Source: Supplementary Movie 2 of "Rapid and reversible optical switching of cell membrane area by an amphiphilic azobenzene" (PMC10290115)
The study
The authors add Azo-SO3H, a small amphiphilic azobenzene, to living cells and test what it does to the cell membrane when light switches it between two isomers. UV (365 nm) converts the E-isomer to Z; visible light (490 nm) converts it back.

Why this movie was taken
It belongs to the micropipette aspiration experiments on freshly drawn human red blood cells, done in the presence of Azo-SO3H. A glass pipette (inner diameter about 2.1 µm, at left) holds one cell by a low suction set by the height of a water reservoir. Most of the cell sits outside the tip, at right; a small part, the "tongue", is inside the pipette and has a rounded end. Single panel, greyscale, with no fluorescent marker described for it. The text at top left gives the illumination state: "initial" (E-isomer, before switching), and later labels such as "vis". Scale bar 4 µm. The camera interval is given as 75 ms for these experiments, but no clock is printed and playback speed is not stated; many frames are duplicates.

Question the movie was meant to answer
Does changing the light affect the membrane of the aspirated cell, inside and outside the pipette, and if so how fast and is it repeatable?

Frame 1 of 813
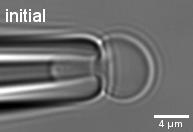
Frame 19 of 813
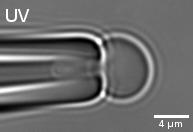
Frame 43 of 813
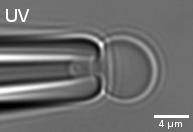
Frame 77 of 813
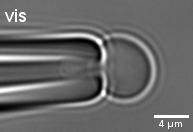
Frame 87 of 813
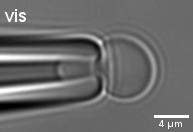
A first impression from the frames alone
The first cycle is not repeated: both endpoints step down, then become stable. Frames: the tongue starts near 6 µm, retreats to about 4 µm, and later cycles between about 5 and 3.7 µm. It ends near 5.1 µm despite the longest visible exposure. Established: visible light usually leaves an azobenzene mixture with some Z, so it need not restore an all-E start. Inference: residual Z explains a lower visible endpoint, but not by itself the slightly lower UV endpoint (about 4 to 3.7 µm, close to measurement error). That second shift hints at a small one-time loss of membrane area or compound, a small volume gain, or an incomplete first UV conversion.

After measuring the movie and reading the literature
First light cycle is only partly undone
In one light-cycled red blood cell, none of ten visible-light phases brings the membrane tongue back to where it sat before the first UV, while the UV position is the same in cycles 1 and 2 and then creeps slowly; the cause was not tested.

The cause was not tested: the movie has no dark recovery and no visible-adapted start, and only one cell is shown.

What is seen is this. With the first UV the tongue pulls back from 5.72 to 3.56 um. Visible light returns it to only 4.98 um, and 10 of 10 visible endpoints stay below the start, including the final 6 s phase at 4.83 um. About 0.60-0.67 of the first retraction is recovered, or 0.70-0.76 if the noisier pipette mouth ridge is the reference. The shortfall is 0.5-0.74 um; pipette drift was subtracted and focus jitter does not explain it. This half of the reader's observation stands.

The other half does not. The UV endpoint is 3.556 then 3.562 um, with no first-cycle step. It then creeps by 0.022 um per cycle, 0.18 um in all, and the visible endpoint drifts too. The reader's 'second shift' at the first cycle loses its basis; the slow drift remains unexplained.

The evidence on cause conflicts. The authors' absorbance data in medium show no shortfall of E after blue light, and salt nearly abolishes residual cis in a related vesicle system. On the other side, their NMR in DMSO gives 93% E as made, 8% after UV and 70% after blue, predicting recovery of 0.67-0.73, close to what is measured. I put residual Z at about 50%.

Slow re-entry of the compound is not excluded: the last phase still creeps, and a curve forced to the original length fits only modestly worse. A one-time loss completed during the first UV would also leave equal UV plateaus, so the reader's refuting test cannot separate it from residual Z. At that step the outer body's fitted radius drops and, by one measure, does not recover, but rounding could do this. Free cells in Movie 1 are mixed: their fine texture does not return to its start, but their plain contrast does, so they do not settle whether the pipette matters.

The paper calls the response fully reversible. Fig 3a hints at a small shortfall, and the Fig 3b axis limit suggests a deeper initial point hidden at its left edge; that is inference. Figs 4-7 were not opened. For this one cell, the first cycle should not be pooled with later ones. A dark state that light does not fully restore is known chemistry, so the interest is modest.

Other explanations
1. Slow re-entry of E compound, visible phase too short (about 20%). For: the last phase still creeps at 0.033 um/s. Against: a free exponential levels at 4.91 +/- 0.06 um; forcing 5.72 needs tau 18.6 s and fits only modestly worse (residual sum 0.040 vs 0.033), so it is not excluded.
2. One-time loss of area or compound, or leaflet transfer, during the first UV step (about 15%). Equal UV plateaus do not exclude it. The outer body's fitted radius falls 0.12-0.18 um at that step and, by the gradient measure, does not recover (3.56 to 3.39, then 3.40 and finally 3.37 um). Its centre also moves right about 4 px, so it may only be rounding; a hand estimate gives about the same outer volume, and small losses cannot be resolved.
3. Pipette hysteresis or adhesion from capture (about 8%). For: cells are captured by suction. Against: the paper says the initial state is stable for minutes; the Movie 1 texture evidence is weak and mixed.
4. Tracking, focus or stage artefact for the whole visible step (about 2%). Pipette drift does account for part of the reader's UV step.
5. Incomplete first UV conversion: disfavoured, UV1 = UV2 within 0.01 um.
Remainder (about 5%): other.

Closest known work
Nearest: PMC11636378 (opened): azo-PC vesicles, dark-adapted versus blue-light state; in deionised water 30% cis remains and dark thickness is not regained, in salt only 3% remains. Same: light-recovered state can differ from the dark state. Differs: built-in lipid, synthetic vesicles, thickness. Left as new: the shortfall in position of an aspirated red cell, n = 1; its cause is open.
PMC10290115 (source, opened): the movie and photostationary values; shortfall not discussed in passages read.
PMC10625111 (passages opened): azo-PC giant vesicles; UV and blue area changes statistically equal, described as reversible; opposite sign of area change. Speaks against a general shortfall.
PMC9780837 (abstract only): photoswitchable amphiphile in POPC vesicles.

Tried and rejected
Outer radius as a volume or area readout: changes at the first step but halo, focus and rounding confound it (ring-fit control recovered an imposed 0.96 scaling as 0.958). Per-cell area in Movie 1: only 3-4 cells matched, too few. Whole-field area fraction in Movie 1 rises through the film (0.472 to 0.539), confounded by drift. Label-change detection in Movie 1 failed; phases cut by contrast. Mouth ridge as main reference: noisy early, values reported above.

